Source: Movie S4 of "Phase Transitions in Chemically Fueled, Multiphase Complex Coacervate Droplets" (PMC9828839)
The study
The authors build cell-free droplets, as a model of membraneless organelles, from a short peptide and two polyanions, poly-U RNA (pU) and polystyrene sulfonate (pSS). A carbodiimide fuel converts the peptide to a short-lived, more positively charged form that binds the polyanions; water turns it back. They test how this reaction cycle affects the droplets.

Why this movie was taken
It follows droplets in bulk solution during one fuel cycle. No cells are present. Conditions are probably 15 mM peptide, 5 mM pU, 5 mM pSS, 200 mM MES, pH 5.3, with 50 mM fuel. Green is Cy3-A15 bound to pU; red is Cy5-pSS; overlap looks yellow to orange. Single-panel confocal view. The printed clock runs from 4.82 to 9.70 min, presumably after fuel addition; 123 frames, so about 2.4 s apart if evenly spaced. Scale bar 5 µm.

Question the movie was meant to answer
Does the arrangement of pU and pSS in and around the droplets change over this period, and if so, when and how?

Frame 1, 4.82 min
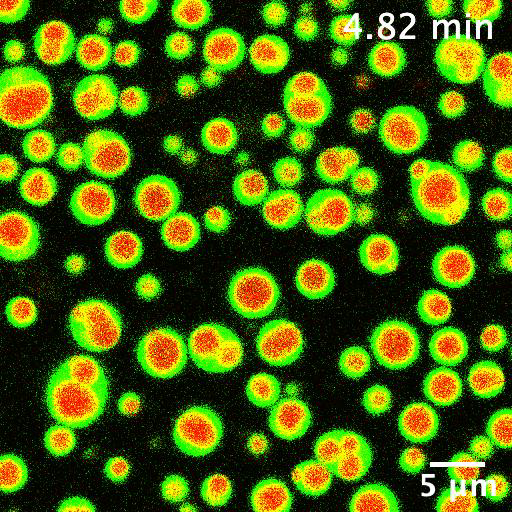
This is a cell-free mimic of a membraneless organelle: droplets held together by a peptide and two competing polyanions, pU and pSS. Carbodiimide activates the peptide to a short-lived, more cationic form that bridges the polyanion chains into a condensed phase. Hydrolysis continually returns it to the weakly binding form, so the droplets last only while fuel keeps activated peptide available. The movie asks whether the two polyanions keep their arrangement as that supply changes.

At 4.82 min the droplets are well developed and already demixed internally. Most hold a pSS-rich core within a pU-rich shell, and little of either label remains in the surrounding solution. Such nesting is expected when the pU phase has the lower interfacial tension with water; pSS probably also binds the peptide more strongly. The intermediate band between core and shell could be partial mixing or optical blur, and small droplets that seem to lack a distinct core may be cut off-centre.

The droplets appear liquid and probably still coarsening. Several enclose two or three pSS cores, some touching or elongated, within one shared pU shell, as if shells merged before cores. A single frame cannot exclude multiple cores having formed inside one droplet.

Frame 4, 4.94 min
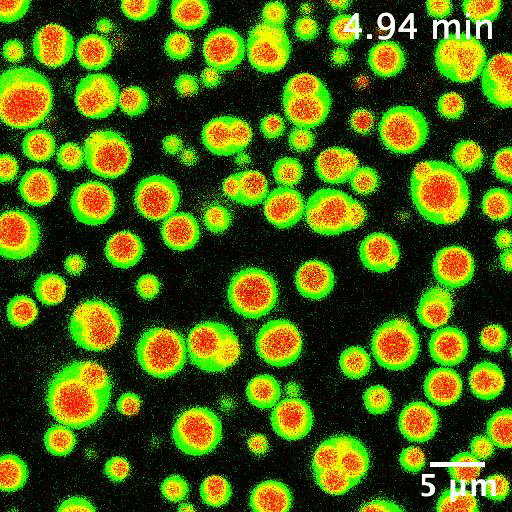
The droplets are coarsening by coalescence, with pU shells joining faster than pSS cores. In the lower part of the field, a three-core droplet and its touching neighbour share one shell by 4.86 min, a single 2.4 s step. Three of their cores are still distinct at 4.94 min; the fourth has faded, so it has either fused or left the plane. Elsewhere a small droplet is separate at 4.90 min, and by 4.94 min its core sits inside its neighbour's shell. This supports the earlier suggestion that multi-core droplets arise by fusion, though it does not show that all do.

The lag probably means the pSS-rich phase is more viscous, or that a pU film between cores must drain first. The cores are still fluid: one elongated core has rounded up. Some partners come into focus just before fusing, probably settling from above, so new droplets in the plane need not be newly formed.

The core-in-shell order of pSS and pU has not changed, so activated peptide presumably still suffices to hold both phases.

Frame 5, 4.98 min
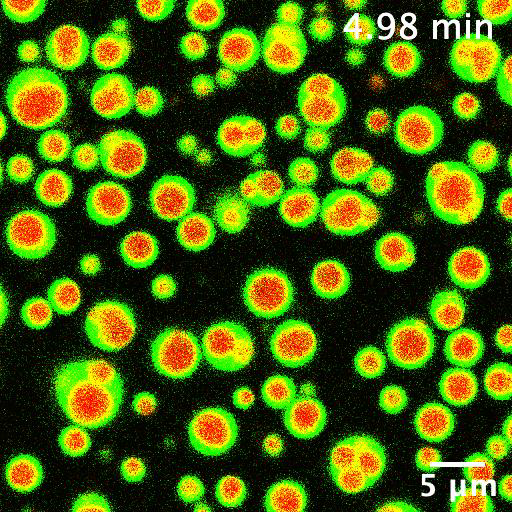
The droplets keep coarsening over these 2.4 s, and their layered order does not change: pSS-rich cores stay inside pU-rich shells, and the surrounding solution stays dark in both labels. Activated peptide therefore probably still holds both phases together.

Much of the new contact seems to come from droplets arriving out of plane. Near the centre, a droplet beside a two-core neighbour becomes larger and hazier and now touches it, probably because another droplet has met it from above. The large two-core droplet at lower left gains a diffuse bulge of pU-rich material while its two cores stay apart, again consistent with shells joining first. Below the centre, a faint pU spot becomes a small droplet with a clear pSS core, more likely settling into focus than newly condensing.

Core fusion remains slower: the three-core droplet still keeps its cores distinct. The whole field shifts together, so droplets entering at the left edge are not new.

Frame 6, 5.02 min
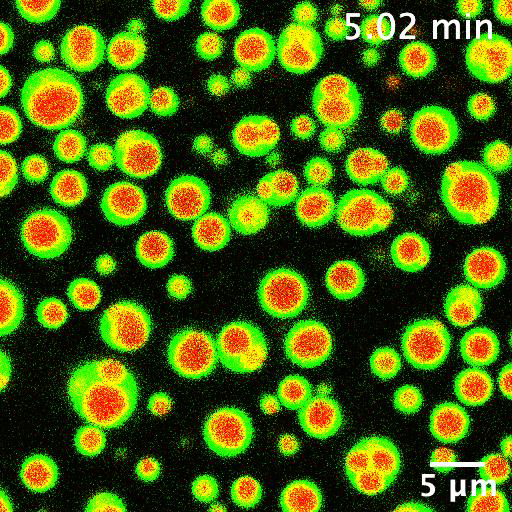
The droplets keep coarsening in these 2.4 s, again with pU shells merging ahead of pSS cores. In the large lower-left droplet, the diffuse pU bulge is now a smoother part of the shared shell and contains a faint patch of pSS, probably a third core just out of focus. This suggests that the incoming droplet was already layered. Its two brighter cores remain distinct, as do those of the three-core droplet.

The hazy droplet near the centre now has a sharp, round outline with a weak pSS interior, consistent with fusion or settling into focus. In a right-hand droplet, weaker pSS now extends into the former pU cap, probably from a second core entering the plane.

A small droplet below the centre moves about 1 µm relative to its neighbours and now touches one, while both keep separate cores. Diffusion or local flow could bring them together. The core-in-shell order persists, with no sign yet that falling activated peptide has changed it.

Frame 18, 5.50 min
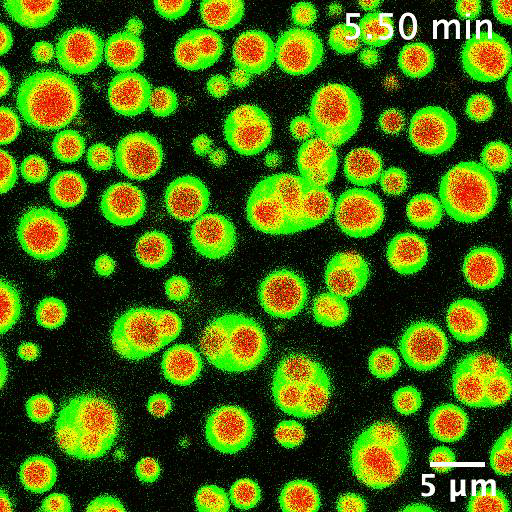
The droplets keep coarsening, and slow core fusion is now visible too. Near the centre, several neighbours join one after another between about 5.18 and 5.34 min into one long body inside a shared pU shell, still with separate pSS cores at 5.50 min. Below it, two neighbours share a pU shell by 5.10 min, yet two pSS cores remain separate at 5.50 min. Three droplets to their right join by 5.18 min, also keeping three cores. Elsewhere, the large multi-core droplet at the right and two near the top reach a nearly single core, so core fusion is delayed rather than blocked, and the pSS phase is still liquid.

Between 5.38 and 5.42 min, one 2.4 s step, the cores turn dimmer and speckled while pU signal is unchanged. The Cy5-pSS loss is about 15% near the centre of the field and about 8% at its corners, and some droplets that come into the plane soon afterwards are brighter. Chemistry in the solution should not act so abruptly or follow the field of view, so Cy5 bleaching is the likelier cause than a fuel-driven loosening of the cores. The cores are not hollow, and pSS does not visibly enter the solution.

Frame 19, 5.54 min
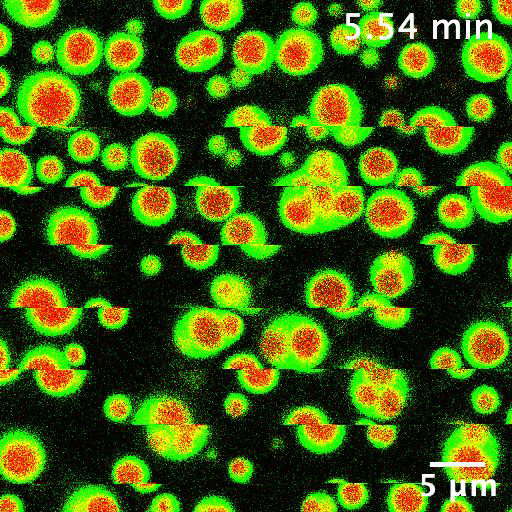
The droplets keep their layered order over these 2.4 s, so activated peptide probably still holds pSS-rich cores inside pU-rich shells. The offset half-droplets are not splitting; the field moved in steps while the frame was being scanned line by line.

Coarsening continues. Above the lower-left multi-core droplet, a small droplet is replaced by a larger, hazier one with weak pSS, probably after fusing with or being overlapped by a neighbour from above. Near the centre, the two-core droplet and the three-core droplet beneath it appear to share a broader pU neck, although a seam in the scan crosses it. Cores in several other multi-core droplets remain distinct.

Previously imaged cores are still speckled, but several droplets entering from the left have more solid pSS signal. That is what Cy5 bleaching confined to the imaged area would leave, and it supports reading the earlier dimming as a change in the dye rather than in the pSS phase.

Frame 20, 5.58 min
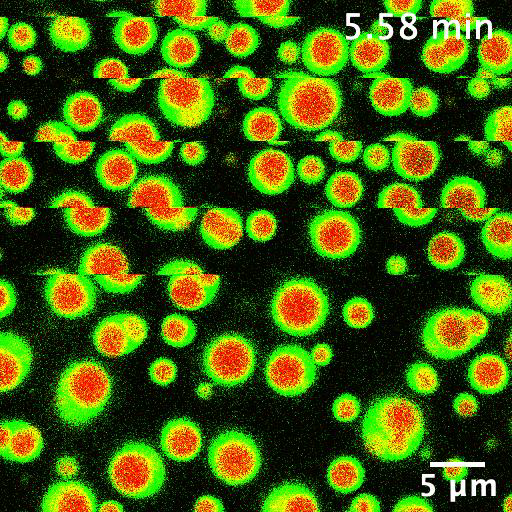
The droplets keep their pSS-core, pU-shell order, and a fresh population shows that this order is general. The field has jumped sideways by roughly 20 µm, so most droplets on the left are newly imaged, and the three-core droplet has left view. These arrivals also include off-centre and paired cores, so shared shells with unfused cores do not depend on earlier imaging here.

The newcomers have solid, bright pSS cores, whereas several previously imaged droplets, now on the right, stay speckled. Because both appear at the same fuel time, the earlier dimming was probably Cy5 photobleaching rather than a fuel-driven loosening of cores, or a global detector or display change.

Core fusion remains slow: two carried-over pairs still have distinguishable, touching cores. The former lower-left multi-core droplet now has a rounder pU outline, with its pSS domains apparently connected beside a pU-rich pocket, although the earlier scan seam makes that change uncertain.

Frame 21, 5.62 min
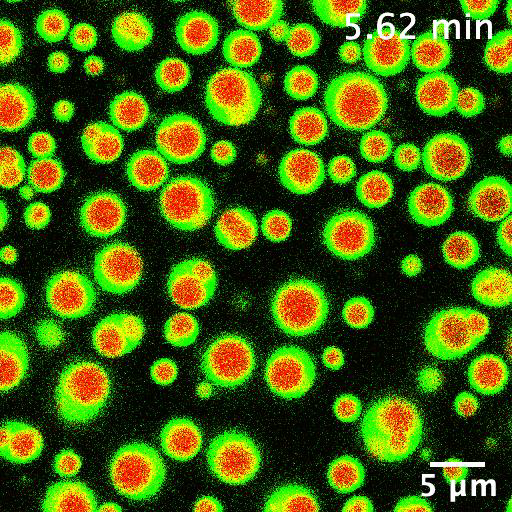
The droplets keep pSS-rich cores inside pU-rich shells over these 2.4 s, and several are caught with core fusion incomplete. With the field now nearly still, droplets that scan seams had cut appear whole, confirming that they had not split. In the upper left, one droplet has a single pear-shaped pSS core that is probably still rounding up after a merger, while its neighbour holds a large and a small core in one pU shell. The multi-core droplet at lower right keeps two joined pSS lobes beside its pU-rich pocket, so its core has not relaxed to a sphere.

Contact does not always lead to fusion: a small droplet that appeared to touch a larger one right of centre is now clearly separate. It may have drifted away, or only overlapped it at another height. Nearby, another small droplet fades and loses its visible core, more likely by leaving focus than by dissolving, since its neighbours persist.

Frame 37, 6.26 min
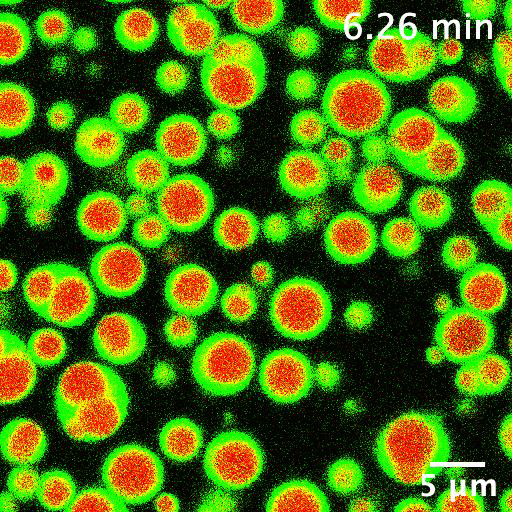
The droplets keep coarsening over these 38 s, and core fusion now catches up with shell fusion in several of them. Left of centre, two pairs of pSS cores that shared a pU shell each become one core. The paired core at the right does the same, while the lobes at lower right merge into a broad pear shape that has not fully rounded. The pSS phase thus still flows, probably driven by interfacial tension and slowed by its viscosity.

New mergers replenish the multi-core population: pairs at the left, the top right and the right now share shells but keep two cores. At lower left, a pU-rich bulge resolves into a second pSS core, so the joining droplet was probably already layered.

Many small droplets lose their cores between 5.98 and 6.02 min, within one 2.4 s step and just as large ones widen. Such a sudden change across the field fits a rise in the focal plane, not dissolution, and the second core at lower left is partly revealed by it. The core-in-shell order persists, giving no sign yet of fuel exhaustion.

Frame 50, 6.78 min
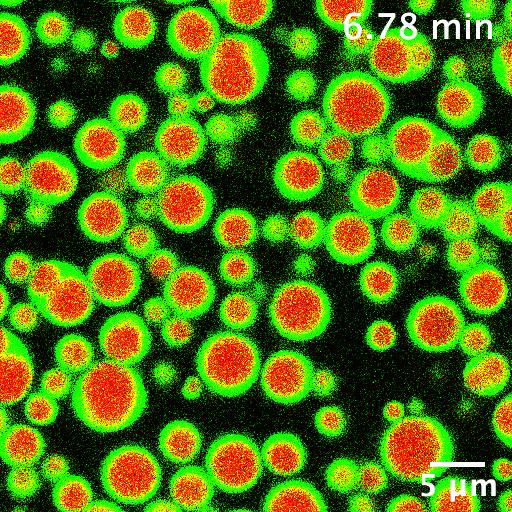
The pSS cores continue to fuse inside already shared pU shells, and the time this takes appears to depend on size. In the large lower-left droplet, two cores a little over 4 µm across meet, form an hourglass by about 6.5 min, and become one nearly round core about 5.5 µm across by 6.78 min, roughly 15-20 s later. A smaller two-core droplet near the bottom shows a single core within about 5 s, although its second core may partly have turned out of the plane. Faster rounding of smaller cores is what capillarity predicts, with interfacial tension pulling against viscosity, but two cases are a thin basis.

The lower-right pear-shaped core has rounded, while cores near the top centre and at the right have joined but remain elongated. Other pairs, at left and upper right, still resist fusion, probably because pU-rich material between them must drain first.

Small layered droplets fill former gaps, most likely by settling into focus. One large right-hand droplet moves away from a neighbour it seemed to touch, so contact need not lead to fusion. Both phases and their order persist, giving no sign of fuel exhaustion.

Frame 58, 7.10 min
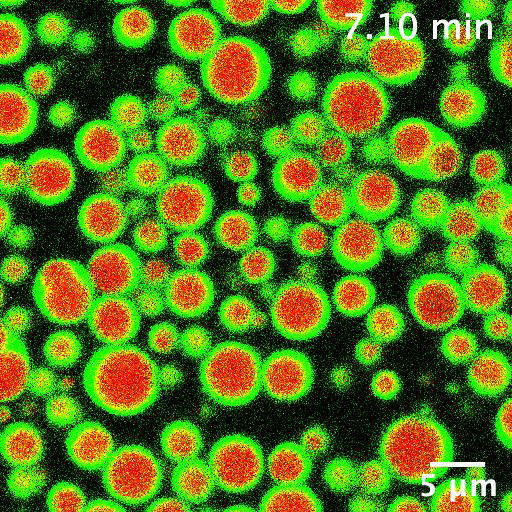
The pSS phase keeps flowing: at 6.78 min I described the pairs at left and upper right as resisting core fusion, and both have now yielded. The left pair still has two recognisable cores at 6.94 min, starts to merge around 6.98 min and holds one pear-shaped core by 7.10 min; the upper-right pair now has one elongated core. A right-hand pair remains distinct within its shared pU shell, so the wait before cores join varies, probably with drainage of pU-rich material between them. Joined cores then relax: those at top centre, far left and lower right have become rounder.

Encounters often remain unproductive. Right of centre, a smaller droplet touches a large neighbour at about 6.90-6.98 min, then separates intact. Nearby, a small droplet's pSS core blurs and returns within seconds, supporting movement through focus over dissolution.

Both phases keep their core-in-shell order, with no sign of collapse as fuel is consumed.

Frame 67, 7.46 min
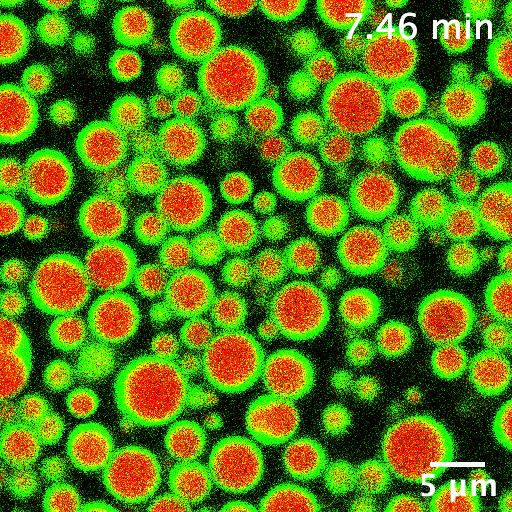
The pSS cores keep fusing inside shared pU shells, and one merger runs quickly from start to finish. In the gap below the touching central pair, a hazy pU-rich body with a small pSS patch comes into focus at 7.30 min. It shows two touching cores in one shell by 7.38 min and a single pear-shaped core by 7.46 min. It probably settled from above, so its shells may have joined before it was visible.

The right-hand pair that was still distinct at 7.10 min now has one elongated core, showing that its long wait was only a delay. Relaxation follows: the left pear-shaped core and the elongated upper-right core have both become nearly round, as expected for a viscous liquid driven by interfacial tension.

The touching central pair stays unfused throughout, so close contact alone is not enough; a thin film of solution probably still separates the shells. The core-in-shell order persists, with no sign of fuel exhaustion.

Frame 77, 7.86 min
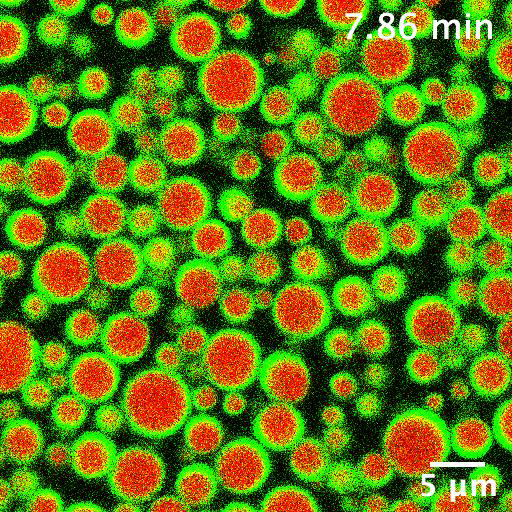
The pSS cores now mostly finish relaxing rather than starting new mergers. The right-hand core that was elongated at 7.46 min is nearly round by 7.86 min, yet one half of it stays clearly dimmer. That half came from a previously imaged, probably Cy5-bleached droplet, so it acts as a tracer: the two liquids have joined and rounded without mixing fully in 24 s, which suggests that pSS chains move slowly within the core. At the left edge, two pinched pSS lobes smooth into one domain, as far as the edge of view allows.

The pear-shaped core below the central pair still has a pU-rich pocket at 7.66 min and is round only by about 7.74 min, some 20 s after its cores touched. I called that merger quick, but only the joining was. Its core is about 4 µm across, so size alone does not set the relaxation time; geometry or trapped pU-rich liquid probably matters too.

The central pair remains unfused, and one of three clustered droplets at the left moves away intact. Both phases remain nested, but the pU rims have dimmed by several per cent since 7.46 min, perhaps the first weakening of that phase.

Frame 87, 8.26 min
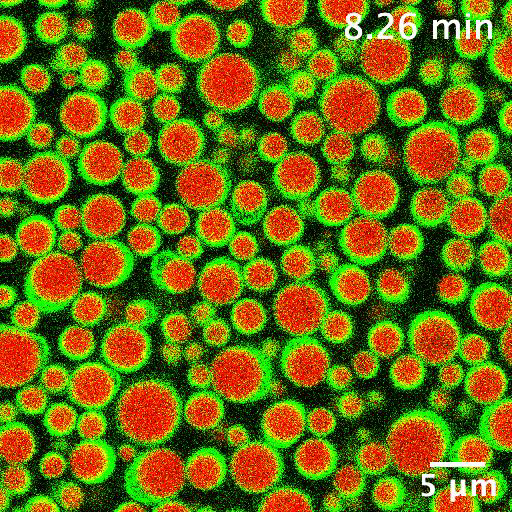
The pU shells now thin, and they thin unevenly, so the nested droplets lose what concentric symmetry they had. Many pSS cores sit off-centre, with pU scant on one side and a thick crescent on the other. Between 7.86 and 8.26 min the thin side loses roughly 40% of its pU signal and the thick side about 15%. The crescents point in different directions, which argues against a shift between the two detection channels.

The focal plane drops at 7.98 min, sharpening many small droplets at once, and this accounts for part of the change; many cores were also off-centre in the first minute of the movie. The rims keep dimming after that step, however, by nearly a fifth from 8.02 to 8.26 min, which neither focus nor coalescence explains easily. Falling activated peptide is probably weakening the pU phase first, and may also change the balance of interfacial tensions around the core.

In two droplets near and left of the centre, the pU lobe has a bright rim and dimmer interior, perhaps a diluted region or nascent vacuole. Two large neighbours that touched below the centre separate intact. Neither phase has visibly gone yet.

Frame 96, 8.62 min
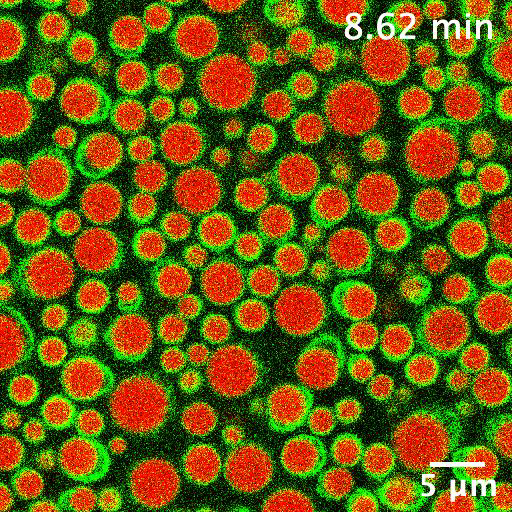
The pU phase is now coming apart while the pSS phase holds, so the two polyanions respond differently as the fuel cycle runs down. In several large droplets the pU crescent first swells into a bulge, then its interior dims to leave a thin pU arch, and finally it fades. Right of centre, a solid crescent becomes a hollow cap between about 8.42 and 8.50 min; at lower right, a similar cap is only a diffuse halo by 8.62 min. A large droplet near the bottom loses most of its lobe between about 8.46 and 8.58 min. This strengthens the earlier suggestion of nascent vacuoles.

Falling activated peptide probably leaves pU too weakly bridged, letting water in and chains out. In related fuelled droplets made of peptide and pU alone, vacuoles appear as the peptide deactivates and the droplet swells, which was explained by RNA efflux held back at the remaining rim [PMC7560875]. The pSS cores stay bright and keep their diameter within about 2%, consistent with tighter peptide binding. Uniform Cy3 bleaching is unlikely, because many neighbouring shells remain bright, and the faint pU haze around fading shells suggests release into solution.

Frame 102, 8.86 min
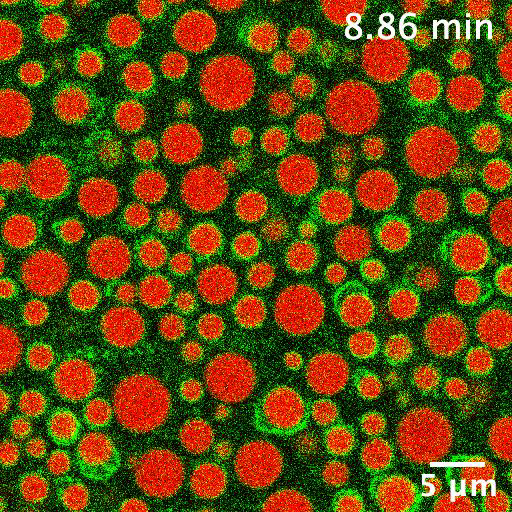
The pU phase is now dissolving across the whole population, leaving many pSS-rich droplets almost bare. Right of centre, the droplet with a hollow pU cap loses it in stages: the arch thins and breaks into patches by about 8.70 min, and only the pSS core remains by 8.74 min. The diffuse pU halo on the large lower-right droplet also goes within about 10 s. Meanwhile, pU haze spreads through the formerly dark solution, which supports release of pU over Cy3 bleaching.

Too little activated peptide probably remains to bridge pU, while pSS, binding the peptide more strongly, still retains enough: most in-focus cores stay bright, round and close to their former size.

Loss is uneven. Many of the largest droplets are bare, whereas several small and mid-sized ones keep pU rims, and the capped droplet above still has a looser, hollow cap. Shell thickness, peptide supply or fusion history could set this timing.

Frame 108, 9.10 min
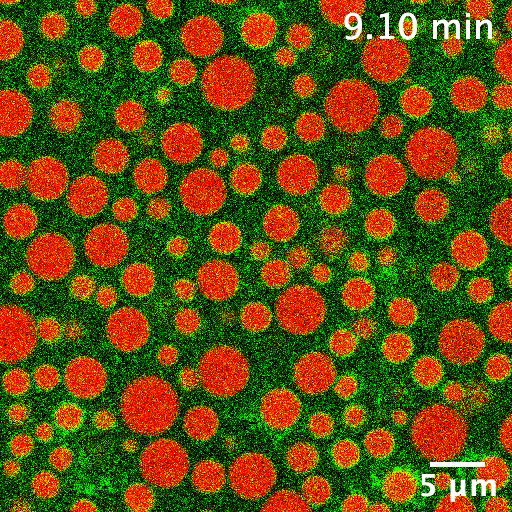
The pU phase finishes coming off nearly all the large droplets, leaving mostly bare pSS-rich bodies in pU-containing solution, while most small and mid-sized droplets still keep a weak rim. At 9.10 min about 95% of droplets with cores over 3.5 µm are bare, against roughly a third or fewer of the smaller ones. The last loose, hollow cap, on a mid-sized droplet below the centre, blurs into haze and is gone by 9.10 min except for a faint patch. The lag there was therefore a delay. Remaining activated peptide probably no longer condenses pU but still holds pSS: large cores keep their size and roundness.

Small droplets lasting longer is not what pU-peptide droplets alone did in an earlier study, where decay time did not depend on volume [PMC9400878]; fusion history or shell composition may matter here.

The solution looks much richer in pU, but its signal cuts out for about a scan near 8.9 min and returns 30-45% brighter in both solution and cores, so a detector or laser change exaggerates this. The fading of rims after that interruption is the firmer evidence.

Two touching pSS droplets at the left edge stay separate, so losing the shell does not cause immediate fusion.

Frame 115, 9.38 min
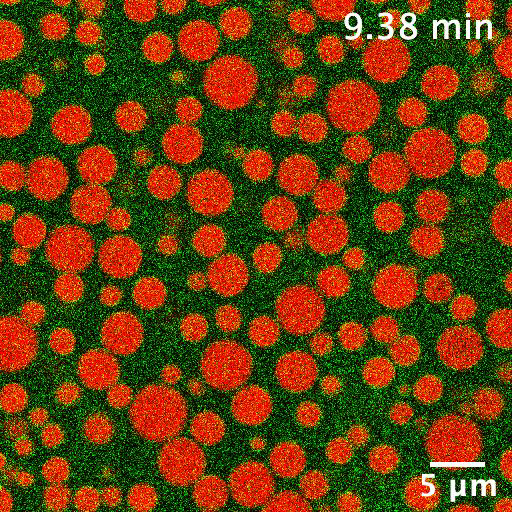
The pU phase completes its dissolution, and the released pU now spreads evenly through the solution. At 9.10 min pU still forms patchy clouds between droplets and thin rims on small ones; rims thin out through about 9.22 min, and by 9.38 min almost no rims or patches remain. Clouds that blur into an even background are what dispersing chains should do, which a detector or laser change alone would not produce. One mid-sized droplet that enters the plane near 9.30 min with a pU-rich rim largely loses it within about 5 s.

The pSS droplets keep their size, roundness and brightness, so remaining activated peptide probably still holds pSS, or pSS retains the peptide even in its weaker form. Bare droplets drift and crowd together, and several now touch without fusing, including the pair at the left edge. A residual interfacial layer or slow film drainage may keep them apart. A large droplet that appears at 9.34 min, where only a hazy spot was visible, most likely moved into focus rather than condensing anew.

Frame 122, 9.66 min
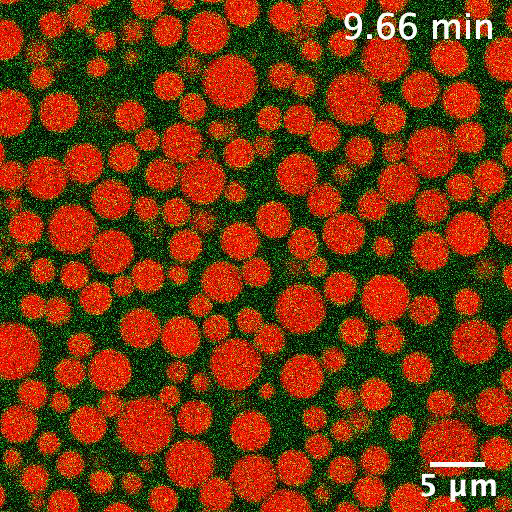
The pSS droplets now outlast the pU phase as bare liquid bodies, and over these 17 s they crowd together without visibly merging. Several new contacts form: the left-edge pair gains a third neighbour, and two large droplets left of centre come together, yet each keeps its own round outline. Slow drainage of the solution between them, or residual charge at their surfaces, probably holds them apart. The largest droplets barely move while smaller ones shift by a micrometre or more, as expected if large ones have sedimented and small ones are still arriving from above.

Released pU keeps dispersing. Its signal in solution becomes dimmer and more even, which fits chains spreading beyond the imaged plane, although Cy3 bleaching could contribute. A bright pU patch at the lower left edge at 9.42 min shows that I called dissolution complete slightly early. pSS droplets show no clear shrinkage, so the pSS phase has not yet begun to dissolve.

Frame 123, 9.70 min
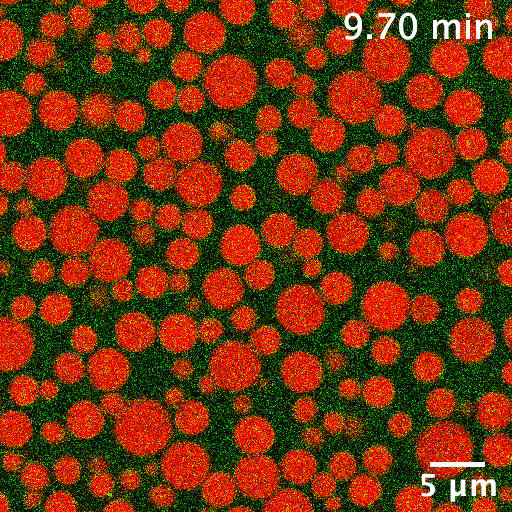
The pSS droplets stay intact and jostle one another over these last 2.4 s, with no visible fusion or dissolution. Contacts are loose: the third neighbour that had joined the left-edge pair moves away with its outline unchanged, while other droplets newly press together. Reversible contact fits a thin film of solution or weak surface repulsion better than a slow merger already under way. The largest droplets still hardly move. A hazy droplet left of centre becomes sharp while another below it fades, so small droplets are passing through focus in both directions.

Released pU remains diffuse in the solution, with no new rims. The arrangement therefore changes clearly over the movie: pSS cores in pU shells coarsen, shells dim slightly before 8 min and then thin unevenly, hollow out and detach, and pU is largely lost by about 9.1-9.4 min, from large droplets first. Falling activated peptide probably drives this, with pU released first because it binds peptide more weakly. The movie ends before pSS dissolves, so that step remains unseen.

